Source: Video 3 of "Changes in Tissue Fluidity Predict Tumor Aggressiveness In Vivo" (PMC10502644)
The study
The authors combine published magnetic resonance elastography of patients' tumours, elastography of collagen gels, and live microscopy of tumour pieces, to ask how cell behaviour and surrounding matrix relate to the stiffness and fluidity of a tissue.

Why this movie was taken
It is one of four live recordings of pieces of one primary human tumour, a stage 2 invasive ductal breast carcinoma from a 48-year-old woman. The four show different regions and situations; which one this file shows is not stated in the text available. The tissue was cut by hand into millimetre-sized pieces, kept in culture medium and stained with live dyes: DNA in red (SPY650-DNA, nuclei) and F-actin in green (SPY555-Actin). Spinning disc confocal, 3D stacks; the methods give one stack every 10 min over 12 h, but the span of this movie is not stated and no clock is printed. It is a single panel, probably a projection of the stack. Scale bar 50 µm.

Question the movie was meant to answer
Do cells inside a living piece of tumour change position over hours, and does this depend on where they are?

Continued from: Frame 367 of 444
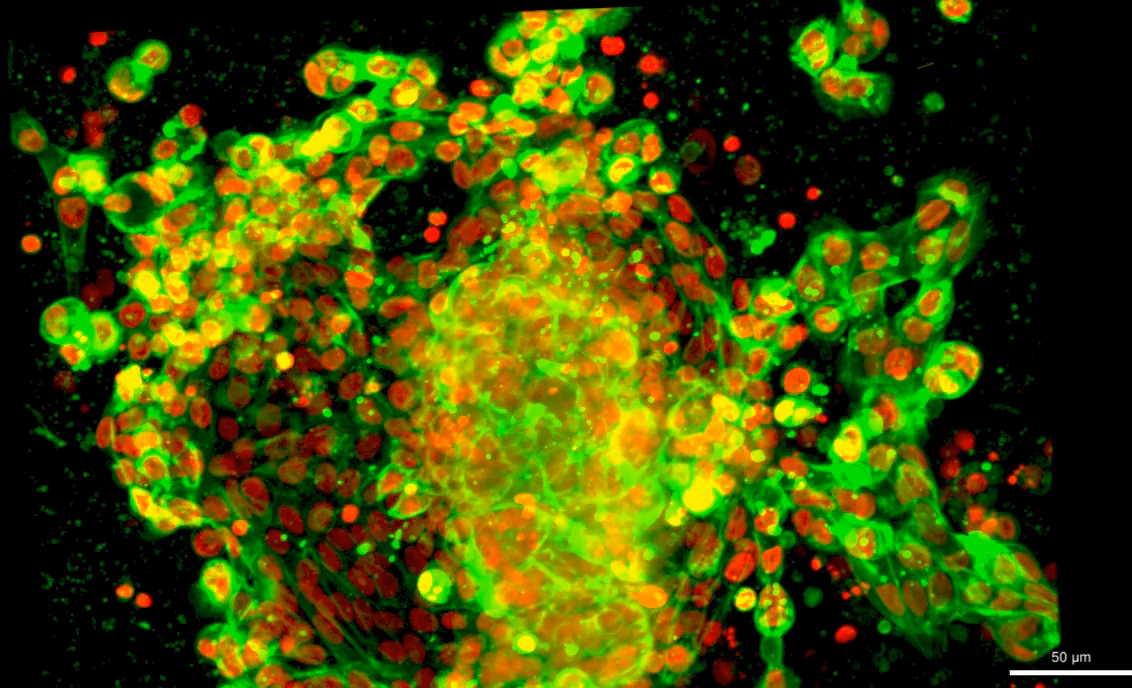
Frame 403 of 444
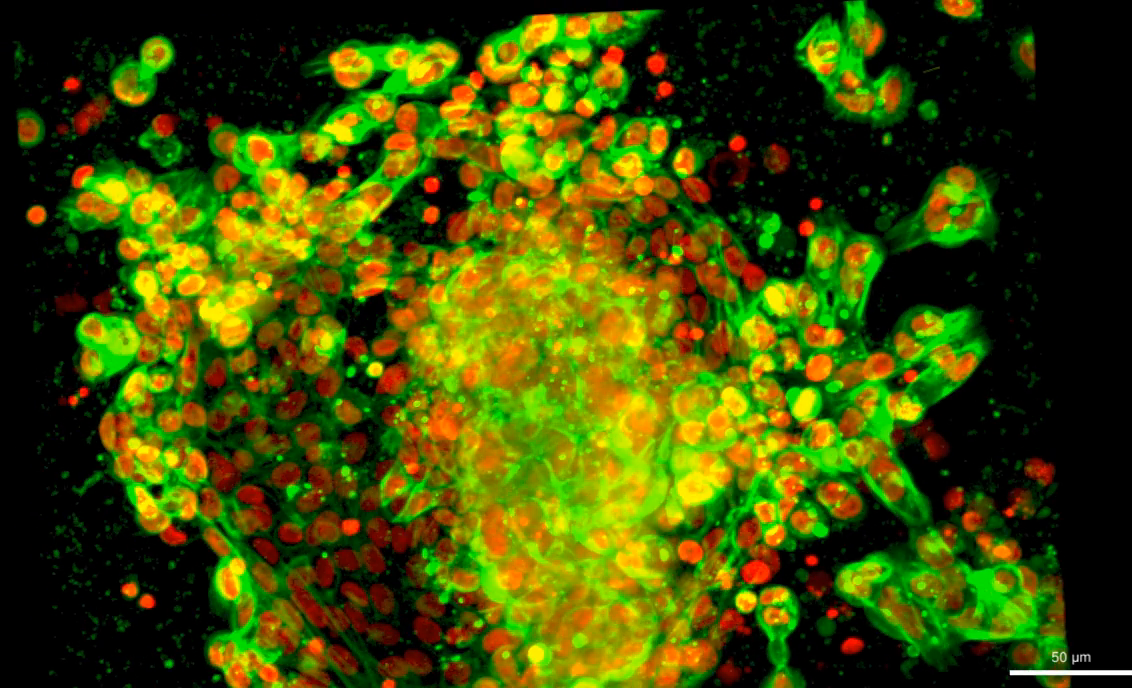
The larger sheet loses most of its remaining links, as expected when contractile cells pull faster than junctions strengthen. First the link between the loop's tip and the outer corner cells below it thins and fails, leaving a rounded cluster on a thin tail. The corner cell, rounded before, meanwhile spreads a fibrous F-actin edge outward, so loss of one anchor does not stop adhesion elsewhere. Holes then leave the lower sheet on two narrow strands; late in the interval the one nearer the mass parts and its end recoils into a rounded knob. The other keeps only a faint F-actin contact at the tip of one tapered cell. Cells left behind crowd against the mass's flank.

In the mass, the tear below the upper lobe shrinks by roughly 40% as elongated, F-actin-rich cells align into a band along it. Crawling or contraction of an actomyosin cable, both known to close epithelial gaps (PMC4510701), could do this. The thin layer still tears elsewhere: a smaller gap opens above that band and, at the end, another beside the core. Where the outer rim broke, cells behind it stretch into a new inner edge, and the rim cell that had rounded up spreads again. The chain's F-actin-poor compartment disappears. Nuclei in the core mostly drift together.

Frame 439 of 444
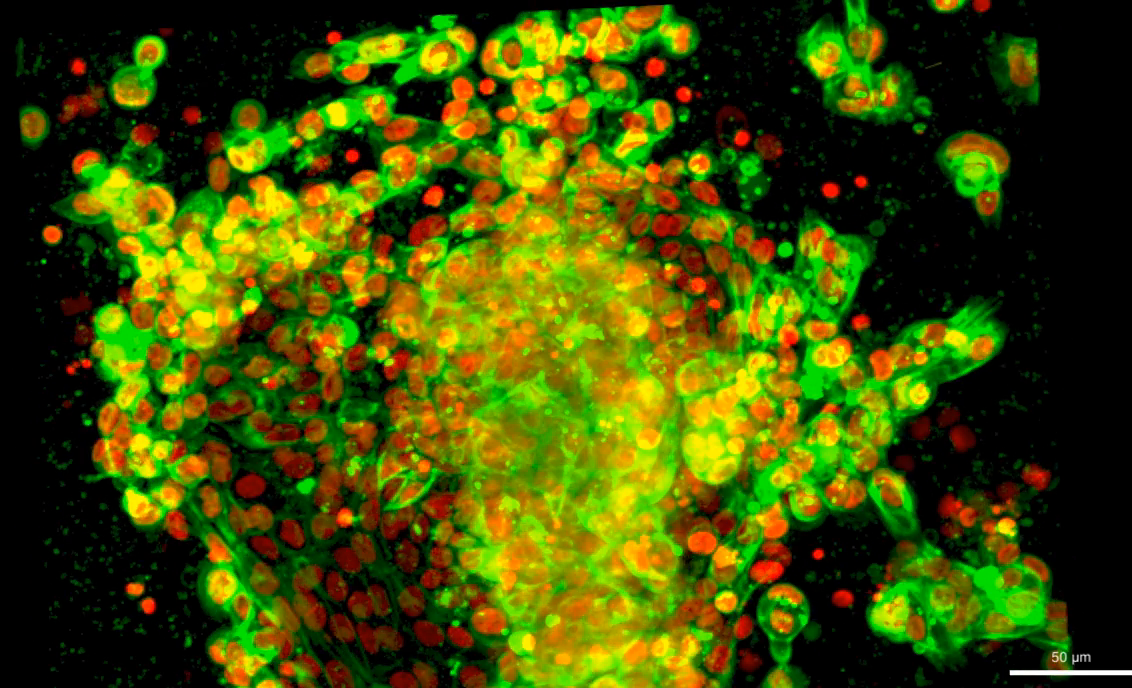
The cells left beside the mass now compact against its flank while continuing to probe outward. The tail of the separated cluster is gone early in the interval, and the cluster rounds up. It then pushes out a small nucleated lobe, so losing its anchor did not end its shape change. The neighbouring multicellular finger narrows and advances its F-actin fan by roughly half a nuclear diameter, with nuclei lined up behind it. That fits protrusion and adhesion at the tip with contraction behind. At its base, cells crowd together around a growing F-actin-dense patch. The lower sheet rounds up further after losing its larger strand, yet one tapered cell still touches it through a faint F-actin contact, so it is nearly, not wholly, detached.

In the mass, repair is partial. The gap beside the core largely fills with nuclei and the tear below the upper lobe narrows by about another third, but an open slit remains and the gap above the band persists. Neighbouring nuclei in the core separate by about 2 µm in an hour, against nearly 5 µm in the sheet. The core is therefore slower to rearrange than the margins, but it is not still, and overlap hides many of its nuclei.

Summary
Living carcinoma tissue combines adhesion, contraction and protrusion, and the balance appears to vary with place. The movie holds 73 successive images, each shown for about six frames, which matches the stated 12 h at 10 min per stack; hours below assume that. From frames 1 to 145 (about 4 h), the dense mass spread outward at its flank, fastest at first, while the larger sheet opened into holes and strands and pulled away from the mass. Between frames 187 and 253 (5 to 7 h), broken ends re-attached, a cord closed into a loop, and the lower link to the mass failed. By frame 313 (8.5 h), F-actin and nuclei had aligned in the stretched loop, and the mass's core had drawn away from its outer rim, widening a thin layer of separate nuclei. By frame 367 (10 h), that layer and the rim had torn; by frame 439 (12 h) the main tear had shrunk to roughly a third of its largest area but stayed open. Meanwhile the sheet broke into groups, some compacting against the mass, one nearly detached. Contractility outpulling adhesion is the likeliest explanation, but no forces were measured. Some cells died; dye exposure, illumination or cutting could have contributed.

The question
Yes: cells in this piece change position, and movement depends on location. Cells in sheets and at free edges separate, reconnect and change neighbours (frames 145, 253, 313 and 439). The core is not static. Nuclei that could be followed there travel about 6 µm in an hour, against 8 µm in the sheet, but they move more together: neighbours separate by a median of 2.6 µm, against 4.2 µm, and about 1% rather than 9% part by a nuclear diameter. Over 3 h the shares rise to 14% and 25%, so slow interior exchange is likely. For comparison, stromal nuclei in the companion Video 1 travel only 1.5 µm in an hour. Overlap hides many core nuclei, and the rates describe projected motion of those that stayed traceable. Density, free space, cell type and matrix vary together here, so the cause of the difference stays open. One piece from one patient cannot show generality.

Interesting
1. Multicellular links fail, recoil and re-form (frames 61 to 439). Some thin to a faint F-actin contact without breaking (frames 283 and 439). Junctions may be remodelled under tension, letting cell groups detach and rejoin. I am confident of the breakage, moderately of the cause. Laser cutting, myosin inhibition and E-cadherin imaging would test it.

2. A layer of oval, well-separated nuclei, a small patch at frame 1, widens between the core and rim until frame 313. It could be a spreading layer of living cells, carcinoma or stromal, that was uncovered or recruited. I am fairly confident of the layer, unsure of its identity. Single z-sections, nuclear tracking, and keratin and vimentin staining would help.

3. A chain of cells carries a large F-actin-poor compartment that pushes a nucleus aside. It rounds up before frame 253, shrinks by 283, swells again by 313 and is lost between 367 and 403. It could be a vacuole, a lumen or stress-related swelling. The displacement and reversibility are clear; the interpretation is a guess. Membrane, lysosome and apical markers with viability dyes would separate these, and lower light exposure would test for imaging stress.

